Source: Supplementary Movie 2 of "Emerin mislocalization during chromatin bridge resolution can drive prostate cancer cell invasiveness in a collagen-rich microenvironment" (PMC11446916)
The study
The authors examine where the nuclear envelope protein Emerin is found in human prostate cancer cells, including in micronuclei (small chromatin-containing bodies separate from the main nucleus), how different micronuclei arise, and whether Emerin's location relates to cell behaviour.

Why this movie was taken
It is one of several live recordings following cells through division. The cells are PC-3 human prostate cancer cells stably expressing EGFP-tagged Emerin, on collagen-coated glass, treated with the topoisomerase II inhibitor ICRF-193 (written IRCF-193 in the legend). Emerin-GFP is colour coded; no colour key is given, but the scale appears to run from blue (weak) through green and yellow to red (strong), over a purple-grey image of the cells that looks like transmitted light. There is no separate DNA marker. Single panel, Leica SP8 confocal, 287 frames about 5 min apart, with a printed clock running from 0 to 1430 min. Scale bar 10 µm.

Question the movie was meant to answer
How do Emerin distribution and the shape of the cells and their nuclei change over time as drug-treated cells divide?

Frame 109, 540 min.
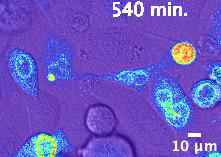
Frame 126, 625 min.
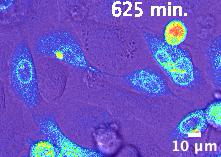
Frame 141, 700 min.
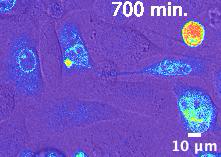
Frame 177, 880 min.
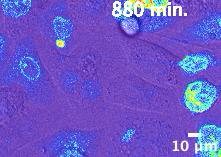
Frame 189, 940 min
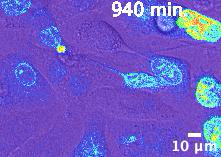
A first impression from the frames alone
Emerin-rich micronucleus-like body appears hours after the split, stays for about 15 h and strengthens while its own nuclear rim weakens. Seen: a 4-5 µm body appears at about 510 min, more than two hours after two cells are distinct (365-385 min). It persists to 1430 min and moves higher on the Emerin scale, while the main nuclear outline stays thin and becomes hard to follow after about 1180 min. Bleaching should dim both. Known: Emerin binds BAF and concentrates on the core region of reforming envelopes and at envelope ruptures. Inference: the body may hold Emerin through dense BAF, lamin or exposed chromatin and act as a sink, leaving the main rim poor. The late onset suggests maturation, rupture or budding in interphase rather than simple enrichment at mitotic exit. DNA content is not shown, and focus or the edge of view may explain part of the rim loss.

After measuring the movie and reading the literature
Emerin-rich micronucleus appears suddenly in one daughter cell
In one drug-treated cancer cell, a small body rich in the nuclear-membrane protein Emerin appears about two hours after division, nearly reaches full brightness within 25 minutes and lasts 15 hours; the source paper already shows this very cell and explains such bodies as Emerin sinks.

Limits first: there is no DNA, rupture, BAF or lamin marker and no z-stack, so the body's content, its trigger and exact focus cannot be tested in this movie. The result is one cell of one followed.

The reader saw a real event. No compact Emerin body is visible in the left daughter at 505 min. A spot appears at 510 min and is near its final brightness by 530 min (index 75, 118, 176, 184 at 505, 510, 515, 530 min). It is followed to the end. Two daughters were distinct about two hours earlier, which argues against simple loading at mitotic exit unless the body was out of focus.

The claim that the body strengthens while the rim weakens is only partly right. The body gains most of its signal in about 25 minutes and then drifts up about 10% on a non-linear colour scale. The rim holds for four to five hours. From 780 to 1130 min it falls from 58 to 31 while one neighbour stays at 46-49. Later frames cannot be scored.

The rest of the daughter loses 31% of its index between 505 and 545 min at similar area. Three things weaken this as evidence of a drain: the fall had begun by 465 min, the sister fell 22% in the same window from a brief peak, and the neighbour's sum dipped before recovering. Transmitted texture also rose slightly at onset, so a small focus shift is possible. I put focus entry at about 20%.

The sink explanation rests mainly on other cells. In Movie 5 a bleached body refills within minutes, and Fig. 4c,d plots exchange in both directions. This rules against a low-exchange trap. Bodies of this class carry DNA, Sec61b, LBR and often BAF-1, and almost all lack lamin A/C. BAF covers laser-ruptured micronuclei by ten minutes in PMC11445188, so rupture fits the speed but is untested here.

The finding is in the source paper. Fig. 3a row 2 is this very cell, with the bridge at 460-505 min and the micronucleus at 515, 550 and 1050 min. Fig. 3e plots the rim-to-cytoplasm fall in 15 live cells, and the abstract calls the bodies sinks.

What is left is one cell's timing and position: abrupt loading, late rim loss, and a body roughly opposite the visible tether by eye. Movie 1's spot forms at the bridge tip instead, and Fig. 7 already draws a far-side body. Z-summed Emerin with H2B and an NLS reporter through onset would decide.

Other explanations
1. An existing body came into focus (about 20%). For: single plane, a cell changing shape, abrupt onset, rising texture gradient at onset, cell signal already falling beforehand. Against: size and brightness build over several frames, and the body then stays visible through 15 h of movement.
2. Emerin-rich ER or membrane aggregate or engulfed debris without DNA (about 10%). For: no DNA marker, nearby debris. Against: DAPI in the paper's class of bodies, not tested here.
3. Rim loss from bleaching or focus only (about 40% for the rim part alone). For: the neighbour fell 68 to 44 between 530 and 730 min. Against: from 780 to 1130 min the neighbour is 46-49 while this nucleus falls 58 to 31. Only one neighbour was measured.
4. Simple enrichment at mitotic exit (below 10%). Against: no compact bright body seen in this cell between the split and 505 min, unless it was out of focus.
5. Within the main explanation, bridge breakage and rupture of an earlier dim micronucleus cannot be told apart here.

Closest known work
PMC11446916 (source; opened): same cell, same event, same sink explanation, with counts and iFRAP. Left over: only this one cell's time course.
PMC11445188 (opened in part): laser-ruptured HeLa micronuclei with BAF-GFP over the whole micronucleus by 600 s. Similar time scale; BAF rather than Emerin, and induced rupture.
PMC12669966, PMC9617480, PMC2851613 (abstracts only, not opened): Emerin enrichment in ruptured nuclear blebs; lamin C with BAF and cGAS at laser ruptures; micronuclei and buds arising from bridges or in interphase.

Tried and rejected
- Threshold-only masks merged cells; replaced by hand-seeded watershed masks, which still vary in area for the neighbour.
- Nucleus readings after ~1180 min discarded.
- Just after bleaching, Movie 5 body was read at a fixed position.
- My earlier reading that the whole-cell drop proves recruitment at onset was weakened: the drop began before onset and the sister also fell.
- My earlier statement that texture was unchanged at onset was corrected: it rose.
- Low-exchange sink rejected by Movie 5 and Fig. 4d.

